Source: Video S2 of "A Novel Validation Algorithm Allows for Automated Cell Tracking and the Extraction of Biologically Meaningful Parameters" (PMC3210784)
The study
The authors film unstained cells growing in culture dishes and develop software that detects each cell, follows it from image to image and checks the resulting tracks for errors. Image series corrected by hand by scientists serve as the reference.

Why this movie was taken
It is the raw image series for reference data set B. It shows adult stem cells from the exocrine pancreas of rat (passage 39), untreated, in a polystyrene dish in medium with 10% serum at 37°C and 5% CO2. Single panel, greyscale, oblique illumination, 4x objective; no label or fluorescent marker, so brightness is optical contrast only. One image every 10 min, 399 images, about 66.5 h. No clock or scale bar is printed. The original pixel size is 1.6 µm (1376 x 1038 pixels); if this 800 x 600 file shows the whole field, one pixel is about 2.75 µm and the field about 2.2 x 1.7 mm.

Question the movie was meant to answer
What does each cell do over time (position, shape, brightness, any division, loss or contact with neighbours), and how does the population as a whole change?

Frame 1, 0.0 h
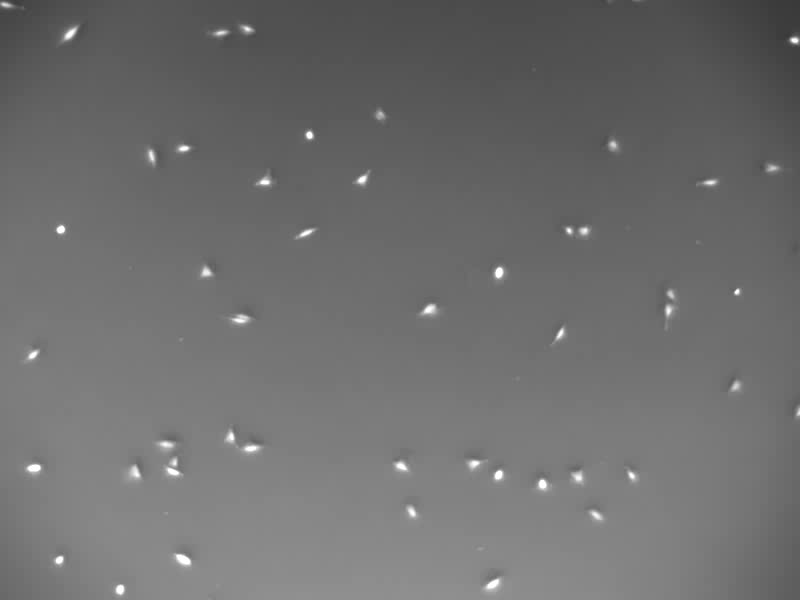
These are adherent, mesenchyme-like stem cells from the exocrine pancreas of an adult rat, growing as a sparse monolayer. Each cell grips serum proteins adsorbed to the polystyrene through integrin adhesions. Actin polymerisation pushes protrusions forward, and actomyosin contraction pulls the rear along, so cells of this kind usually crawl as single spindles. To divide, they typically loosen most adhesions, round up for roughly an hour, split, and spread again. Serum supplies growth and adhesion factors and no treatment is applied, so the film follows baseline migration, proliferation and loss over nearly three days, with ample free surface at the start.

Just under 50 cells occupy the field, roughly 13 per mm² if the whole field is shown, so most have no neighbour within reach and contact should barely restrain them. Most have already attached and polarised: they are spindle-shaped or triangular, some with thin tapered processes. Around nine are compact, round and very bright, because a thick cell deflects more of the oblique light. These could be in mitosis, still spreading after plating, or detaching and dying; one image cannot separate these. A few cells sit in close pairs, perhaps recent sisters or chance neighbours. Movement and division cannot be judged yet.

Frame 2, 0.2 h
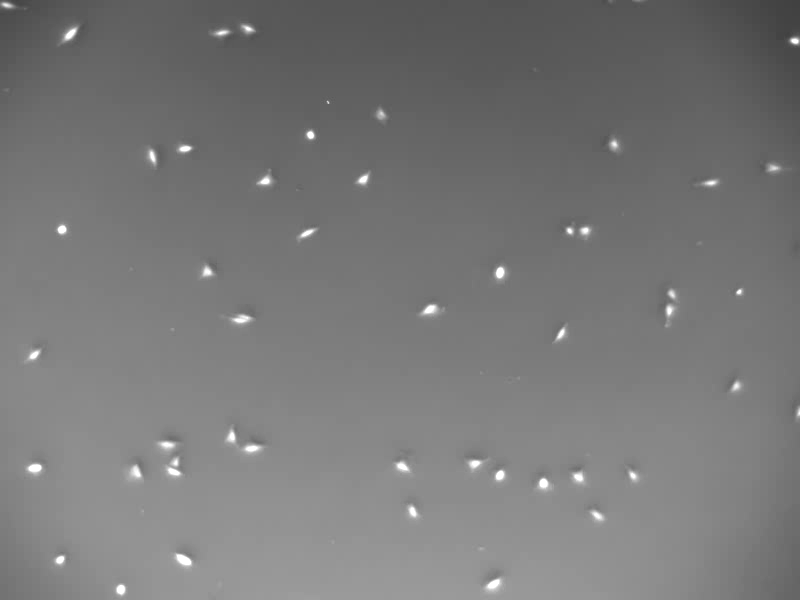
Over these ten minutes the cells remodel their edges but do not clearly travel. Nearly all of them shift by the same tiny amount in the same direction, so that is movement of the field, not crawling. Real change shows at the thin processes. In the close vertical pair, the lower cell's trailing process looks shorter and blunter, and one triangular cell's upper process has thinned to a small bead. Probably the adhesions at these tips are weakening while actomyosin contraction pulls the membrane back, but retraction alone does not show which way a cell will go.

The round, bright cells all stay round, and none splits, flattens or disappears. Ten minutes is short compared with the roughly hour-long mitotic rounding typical of such cells, so division, slow spreading and dying all remain possible. The side-by-side pair of small round cells keeps its spacing, so they could be recent sisters, but no division was seen. Population size is unchanged.

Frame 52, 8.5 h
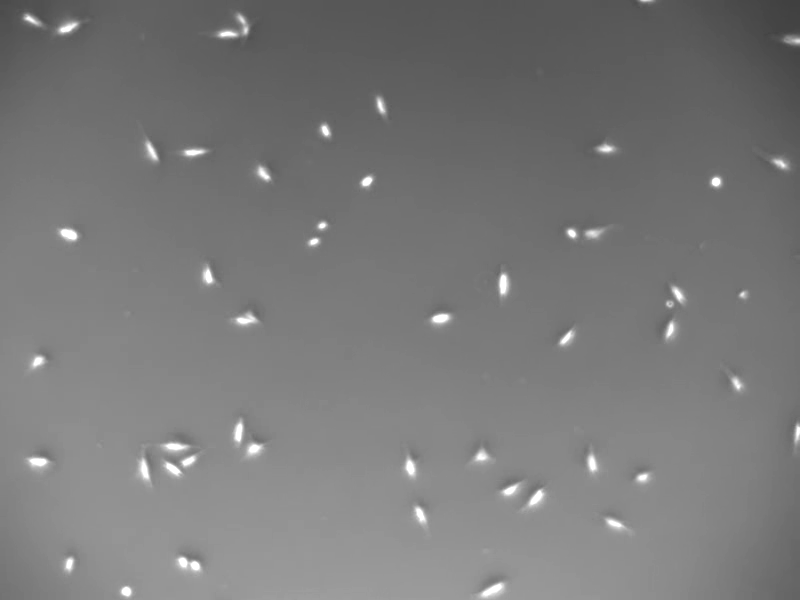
The culture is shifting from settling into growth: most cells that began round have spread, while other, already spread cells round up and divide. The isolated central round cell and two in the lower row stretch into spindles without splitting, and the round cell near the left margin elongates later. This supports slow attachment, probably after recent plating, rather than mitosis for those cells.

In the top group, a spindle rounds by 2.5 h and is two touching cells by 3.2 h. Left of centre, another withdraws its tips, is round by 5.7 h and is two small cells by 6.2 h. An oval cell near the lower edge also becomes a touching doublet, probably new daughters.

One central cell starts a division it does not finish. It rounds by 4.5 h and pinches into two lobes by 5.5 h, but the waist then fills, leaving a single smooth oval from 6.2 h. The cleavage furrow has most likely regressed; in other cells failed cytokinesis leaves one binucleate, tetraploid cell [PMC4505553]. At upper right, a spindle becomes a sphere between 3.3 and 3.5 h and never splits, long for mitosis, so arrest, detachment or death is plausible.

Most cells have moved only a body length or two. No clear cell loss is visible; the tiny body crossing the field probably drifts in the medium.

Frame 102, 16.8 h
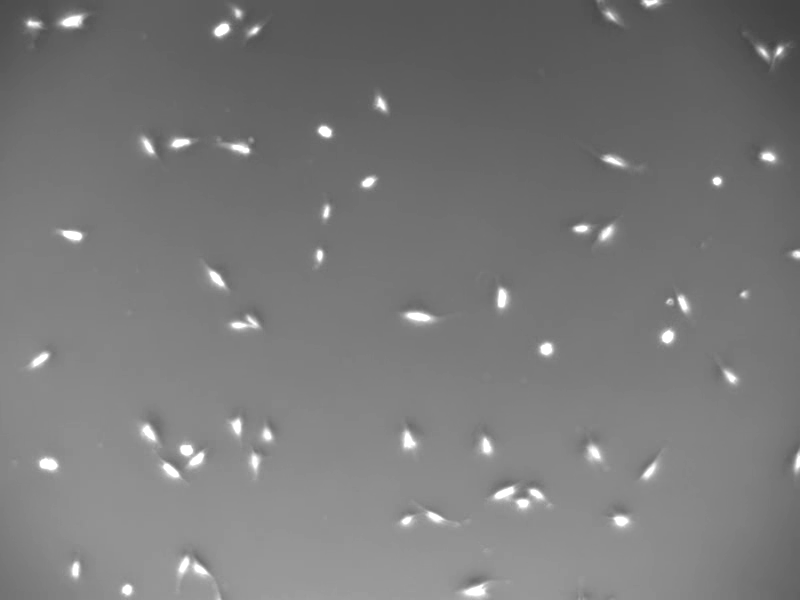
The population is now in steady division, and several cells pass from spindle to two daughters within about an hour and a half. The lower-centre spindle is still elongated at 14.0 h, is two compact cells by 15.5 h, and by 16.8 h one daughter has a long process. At upper right, a cell is round at 15.5 h and two spindles by 16.8 h. One cell of the lower-left group rounds by 13.2 h and is two by 14.2 h, and one of the lower-right pair splits between 16.2 and 16.8 h. A top-group cell rounds at 16.5 h and is probably in mitosis.

Just under 60 cells are now present, with at least one entering from the top edge. The spindle right of centre and one near the right margin are newly round, probably entering mitosis.

The lower-edge doublet has spread into two spindles, and the sisters left of centre have moved apart, so both divisions completed. The central cell whose furrow closed back instead lengthens into one unusually large spindle, with no sign of two daughters, which favours failed cytokinesis. An upper-left spindle blebs strongly from about 13 h without dividing, so its cortex is contracting unevenly, perhaps under stress. The upper-right cell, round for over 13 h, is not in normal mitosis; arrest or death is likelier.

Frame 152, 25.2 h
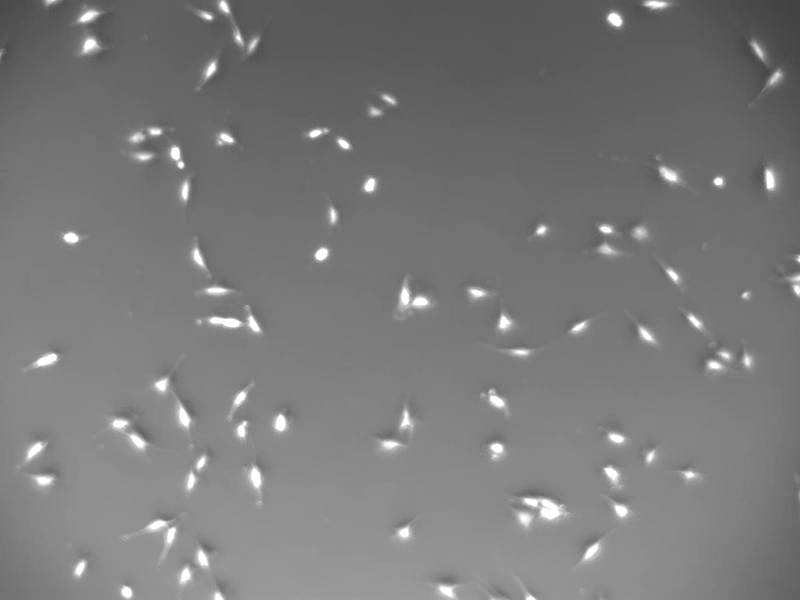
The culture has entered a concentrated burst of division: just under 60 cells become roughly 90 in 8.4 h, far faster than the earlier rise from just under 50. Many cells were probably at a similar cycle stage after attachment and reach mitosis together. The round cell right of centre and the one near the right margin are each two by 18.5 h, confirming mitotic rounding.

The large central spindle, left undivided when its furrow failed, now re-enters mitosis. It is round at 20.8 h, lengthens by 22.3 h and is two bulky touching cells by 22.7 h, about 17 h after the failed attempt. Doubled DNA content, if present, has therefore not blocked its cycle, and it divides in two rather than into several parts.

Daughters differ afterwards. Some separate into long spindles; those right of centre still seem joined by a thin process. Others, below centre, born near 20.3 h, stay compact with blebs to the end of the interval, suggesting slow readhesion or stress. The lower-right trio becomes a tight group of four.

Left of centre, one of the touching pair rounds at 23.7 h and is splitting by 25.2 h. Above it, the lower of the two sisters born near 6.2 h is newly round at 24.7 h, probably entering mitosis after about 18.5 h, a plausible cycle length. Some isolated cells have not divided, and the long-rounded upper-right cell is unchanged.

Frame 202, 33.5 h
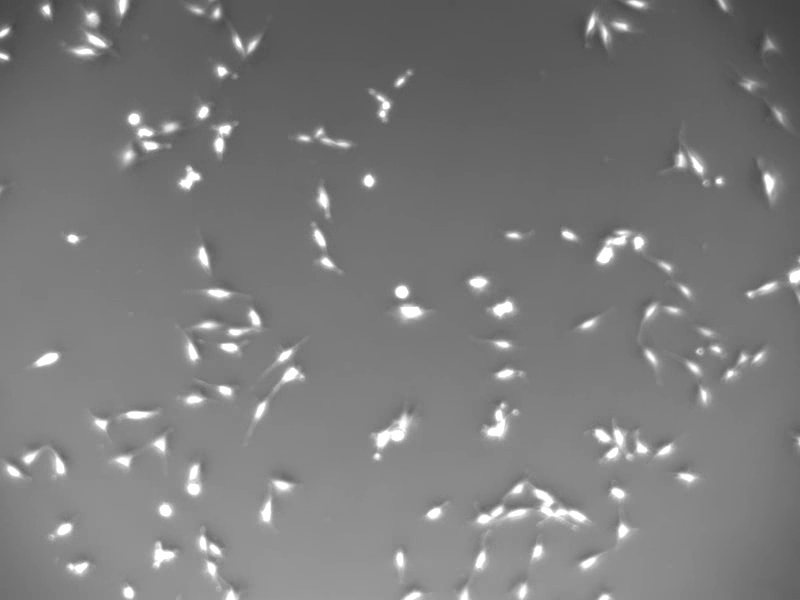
The division wave continues: about 90 cells become roughly 140 in 8.3 h, by my count, with clustered cells making the total approximate. Related neighbours often divide together. The tight lower-right group of four draws into rounded clumps around 30.7 h, then opens into an arc of about eight cells, consistent with near-synchronous sister divisions.

The two blebbing sisters below centre become smooth spheres together by 30.5 h, lengthen by 31.2 h and form several cells by 33.5 h. They can be followed without a break from their birth near 20.3 h, so each completed a cycle in about 11 h, and their long blebbing did not signal lasting damage.

A spindle farther right rounds at 30.0 h and has split by 31.0 h; its daughters crawl apart but still seem linked by a thin process. Daughters mostly spread locally, leaving large cell-free areas, so dispersal lags behind proliferation. Two cells, at the centre and above it, are newly round, probably entering mitosis. The long-rounded upper-right cell neither spreads nor divides, and it has become smaller, which favours a dying or dead cell over mitotic arrest.

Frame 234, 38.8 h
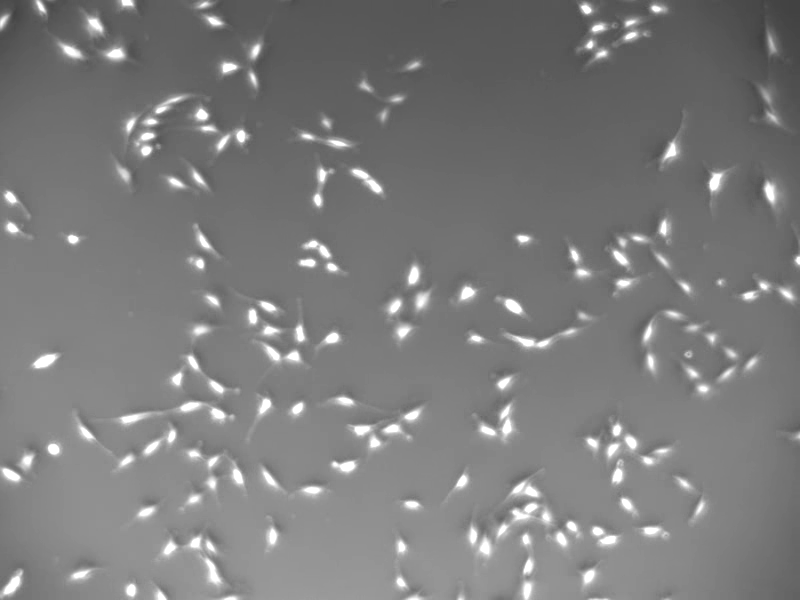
Proliferation continues at close to the earlier pace: about 140 cells become roughly 180 by my count, though opening clumps expose cells that were hidden before. The two cells newly round at 33.5 h each divide, confirming mitosis. The central one's neighbour rounds as it splits, leaving four cells by 35.3 h. These two are the daughters of the large central cell, so they cycled in about 12 h and stayed in step. Near-synchronous division of relatives recurs: the top-right group is mostly rounded at 38.0 h and about seven small cells by 38.8 h. The single spindle right of centre is round at 36.2 h and two daughters by 37.2 h.

The compact clump below centre opens into a spreading group, and cells at upper left elongate along a shared arc. Adhesion between neighbours and mutual alignment probably hold such groups together while their members crawl.

The shrunken round cell at upper right is touching a neighbouring spindle at 35.7 h. Ten minutes later it merges with the spindle's outline, and the spindle's body bulges and stays broad. In phase contrast of the same field a rounded inclusion remains inside that cell at 38.8 h. Engulfment of a dead cell is likely, since fibroblasts and other non-professional phagocytes can clear corpses [PMC5712531], though simple overlap cannot be excluded. The two isolated cells on the left remain undivided, so cycling is uneven.

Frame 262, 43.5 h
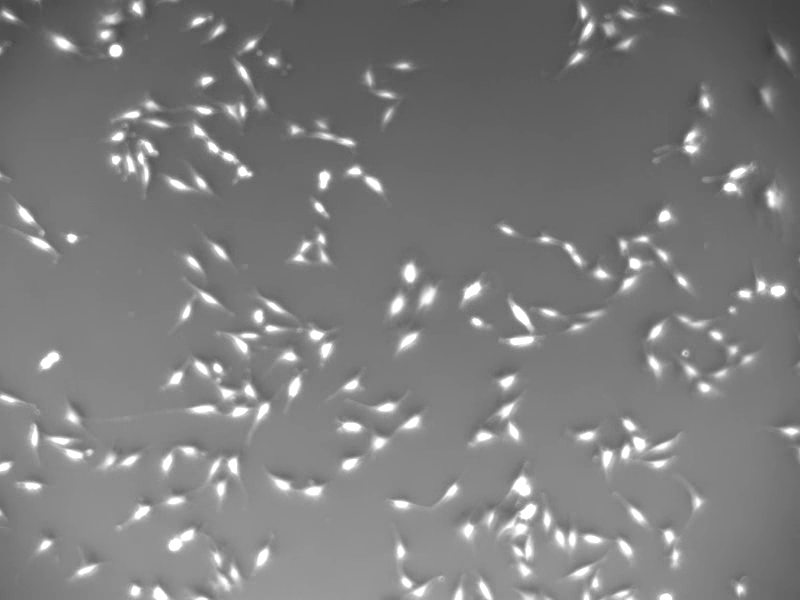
Proliferation continues, with just over 200 cells now against roughly 180. That rise may be slightly slower than before, but it is within counting error in the clumps.

Cells that had stayed large and isolated now enter mitosis. At upper right, two neighbouring spindles round up within an hour of each other (42.0 and 42.7 h), and each is two cells by 43.5 h. Right of centre, two neighbours divide by 42.7 h and their four daughters string into a chain. The larger of the two isolated left-hand cells draws in to a compact sphere at about 42.2–42.5 h, then narrows at its middle, and at 43.5 h is a dumbbell whose halves have not separated. It was slow rather than arrested, but cytokinesis is unfinished. The smaller one stays compact and single.

The upper-left arc breaks into rounded, blebbing cells by 41.2 h, then opens into a fan of spindles, consistent with clustered divisions and respreading. Lower left, a spindle crawls toward the centre while its long, thin tail trails behind, probably because its rear adhesions release slowly. The right-hand ring and the central foursome barely change, so cycling remains uneven.

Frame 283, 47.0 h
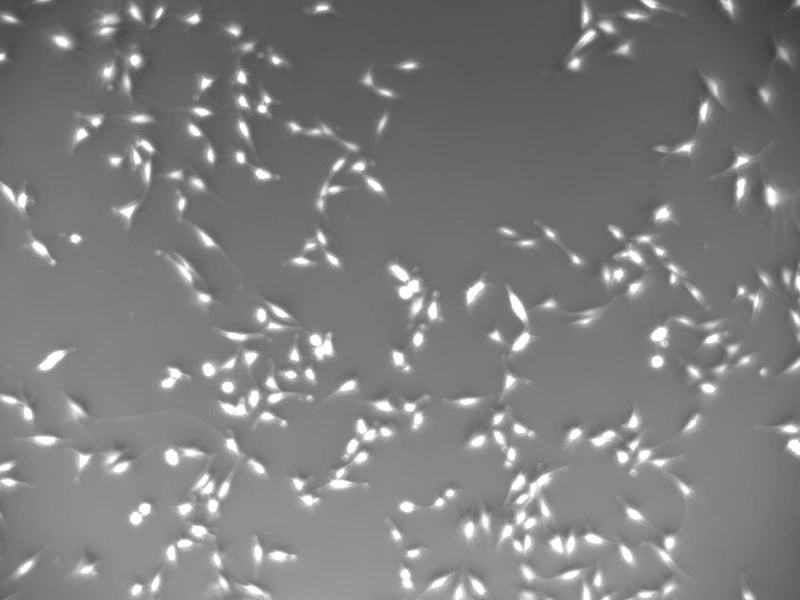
A fresh burst of near-synchronous division runs through the centre, raising the population from just over 200 cells to roughly 250 by my count. In the central foursome, the right and lower cells are round by 45.3 h and each is two by 46.3 h. The top cell follows, rounding by 45.8 h and becoming a touching doublet. Below them, several cells of a slanting group withdraw their processes, are spheres at 45.8 h, pair up by 46.3 h and are a chain of small daughters by 47.0 h. The nearby lower pair becomes about four. Shared ancestry probably keeps these neighbours in phase: the authors' lineage tree for this field assigns most of the slanting row to one founder, whose descendants went from four to eight at about 36 h, so these cells cycled in 9–11 h. Inherited cell size and cycle speed keep even cousins correlated in other cell lines [PMC7018508].

The foursome formed by about 35.3 h, so its cells cycled in roughly 10–11 h, matching the pace of the pair below centre.

The isolated left-hand cell keeps its waist until about 45.8 h, but by 47.0 h the waist has filled and it is one large spindle. The furrow has probably regressed, leaving one cell with two nuclei, as in the central cell early on. Meanwhile the upper-left fan disperses into separate spindles, and two round cells at the right-hand ring may be entering mitosis.

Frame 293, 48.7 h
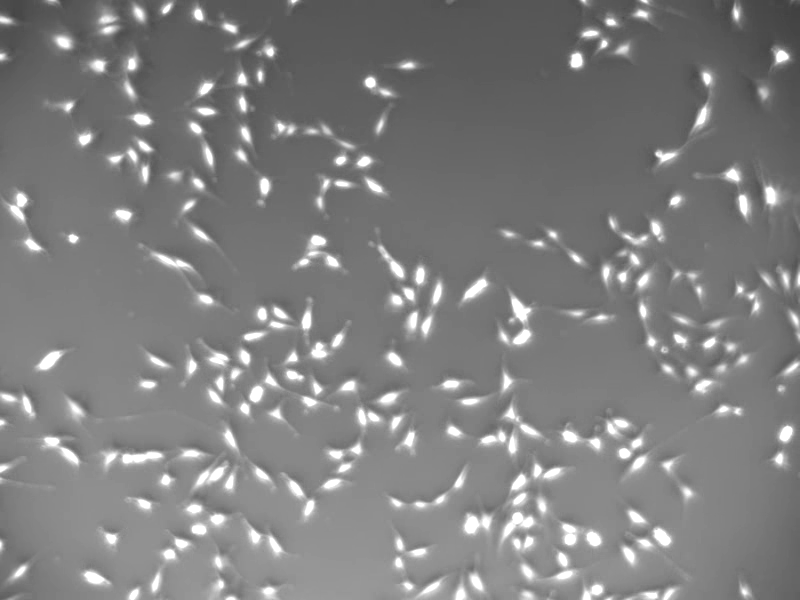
Division continues without a pause, and several cells now run the whole sequence inside this interval. The cell just above the right-hand ring is a sphere by 47.3 h, a doublet at 47.8 h and two separate cells soon after. The two round ring cells divide early and their daughters join its arc of spindles, confirming mitosis. In the crowded group left of centre, two round cells broaden at 47.3 h, are clustered daughters by 47.8 h, and have thin processes by 48.7 h, so readhesion here takes about an hour, probably as integrin adhesions rebuild. A third round cell at the group's upper right splits by 47.7 h, and another neighbour rounds only at about 48.2 h and is lengthening at 48.7 h. Cells in this group therefore enter mitosis within about an hour of one another.

Below centre, a round cell splits at 47.5 h and its daughters extend a chain. The central foursome's descendants spread apart as spindles.

Cells at top right, above centre and lower right are newly round, probably entering mitosis. The population is roughly 270, with no clear loss, and gaps remain. The isolated left-hand cell stays one spindle.

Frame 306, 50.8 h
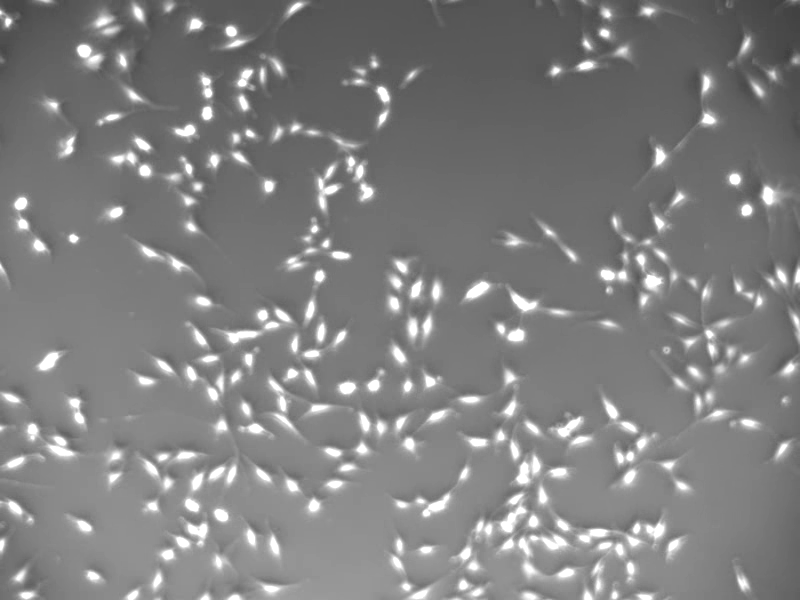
Clusters keep dividing with relatives in step, and crowded cells still enter mitosis, so neither contact nor nutrient supply yet appears to hold the cycle back. The round cell above centre becomes small daughters by about 49.7 h. Its spindle neighbour rounds by 49.3 h and splits by 50.2 h, then a third cell below rounds at 50.5 h. The top-right round cell also resolves into spreading spindles, confirming mitosis. The small group left of centre brightens and bunches at 49.3 h, then opens into several small cells.

At lower right, the round cells fragment into compact, knobbly daughters by about 49.3 h, and others follow near 50 h. By 50.8 h they form a continuous chain of spindles, probably as renewed integrin adhesion flattens them while cell–cell contacts keep them linked.

Two neighbours near the right margin are now both round, probably entering mitosis together. The population is near 300, with no clear loss; the isolated left-hand spindle still has not divided.

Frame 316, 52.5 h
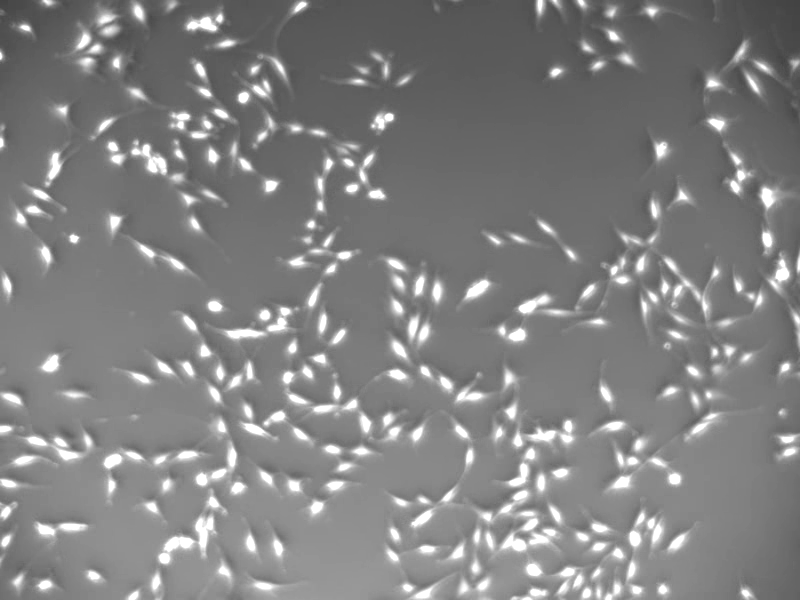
Relatives are still dividing in step, and most now go from sphere to readhering daughters within this interval. The two round neighbours near the right margin broaden by 51.3 h, separate by 51.7 h and form a chain of spindles by 52.5 h, confirming mitosis. In the upper-left crowd, three neighbouring cells are spheres at 51.2–51.3 h and a row of small daughters by 52.0 h, still bunched at 52.5 h. The stack of round cells beside them splits slightly earlier and is already respreading. Above centre, two end-to-end spindles draw together, round up by 52.0 h and are a knot of small cells by 52.5 h, probably sisters dividing together.

A round outline does not always mean mitosis. Left of centre, a cell stays round throughout while its later-rounding neighbour splits by 52.5 h. In phase contrast of the same field the persistent one is dark, not bright-ringed like the dividing cells, so it is attached and flattened around a thick centre and probably in interphase. The isolated left-hand cell shortens but remains single. The population is roughly 330, with no clear loss, and the large upper gap remains.

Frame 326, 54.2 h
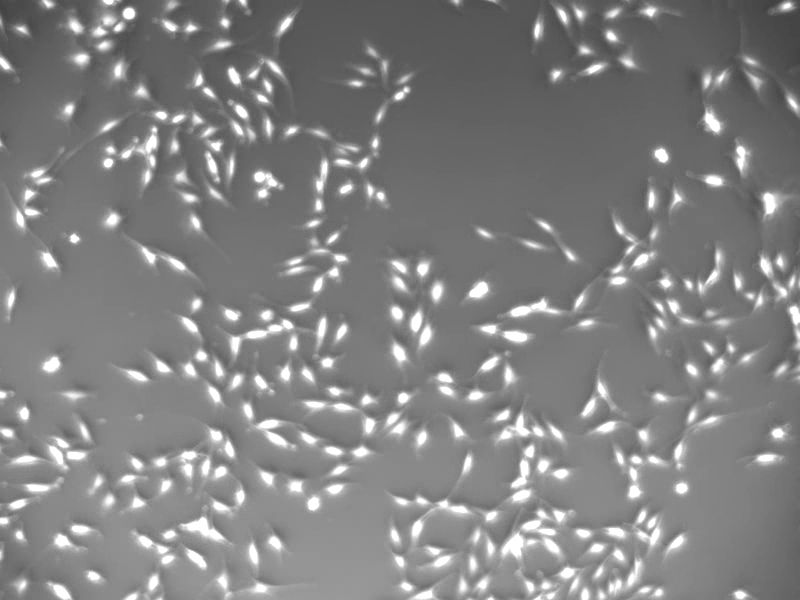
Proliferation continues while newly born cells regain grip and link up with neighbours. The knot above centre unfolds into a chain of small spindles running up to the fan of cells above it, supporting division there. The upper-left row and the rounded lower-left clump likewise open into spindles, probably as new integrin adhesions flatten the daughters.

At lower right, a spindle rounds by 53.0 h, turns knobbly at 53.7 h and is about two stacked cells by 54.2 h. Its neighbour stays a sphere throughout, so mitotic delay or poor attachment is possible. In the upper-left crowd's lower edge, another cell rounds and becomes a cluster of small bodies, probably blebbing daughters.

Migration is visible too: one cell leaves the lower-right crowd and crosses open plastic to touch a lone spindle by 53.7 h. An isolated upper-right cell is newly round, probably entering mitosis. The central columns and the single left-hand cell barely change. The population is roughly 350–360, without clear loss, and the upper gap persists.

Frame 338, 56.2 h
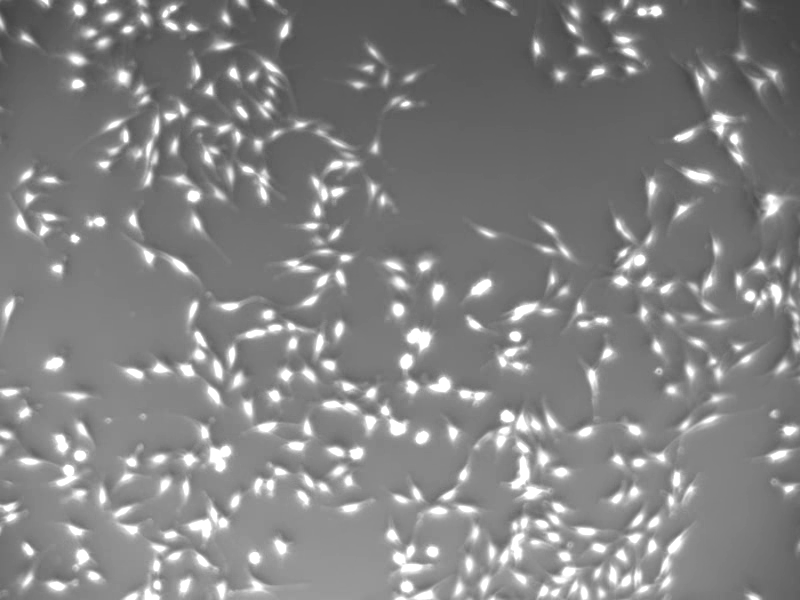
A new wave of near-synchronous mitosis runs through the central columns, which had barely changed before. Their lower spindles round from about 55.2 h, and by 56.2 h some are spheres and others compact, lobed groups; neighbours just below divide or round too. If these cells descend from the foursome that divided near 46.3 h, their cycle is about 10 h, supporting the short cycle suspected earlier.

Right of centre, a spindle is a sphere at 54.8 h, is still round at 55.2 h, elongates at 55.5 h and is two daughters by 55.8 h. The lower-right sphere that outlasted its neighbour broadens at 55.2 h and opens into spindles, favouring delayed mitosis over poor attachment. The isolated upper-right round cell appears to have become two spindles.

The upper-left knot reopens as spindles. Two cells of a triangular group draw into a line and climb into open space. The population is roughly 400, with no clear loss; the isolated left-hand cell stays single and the upper gap remains.

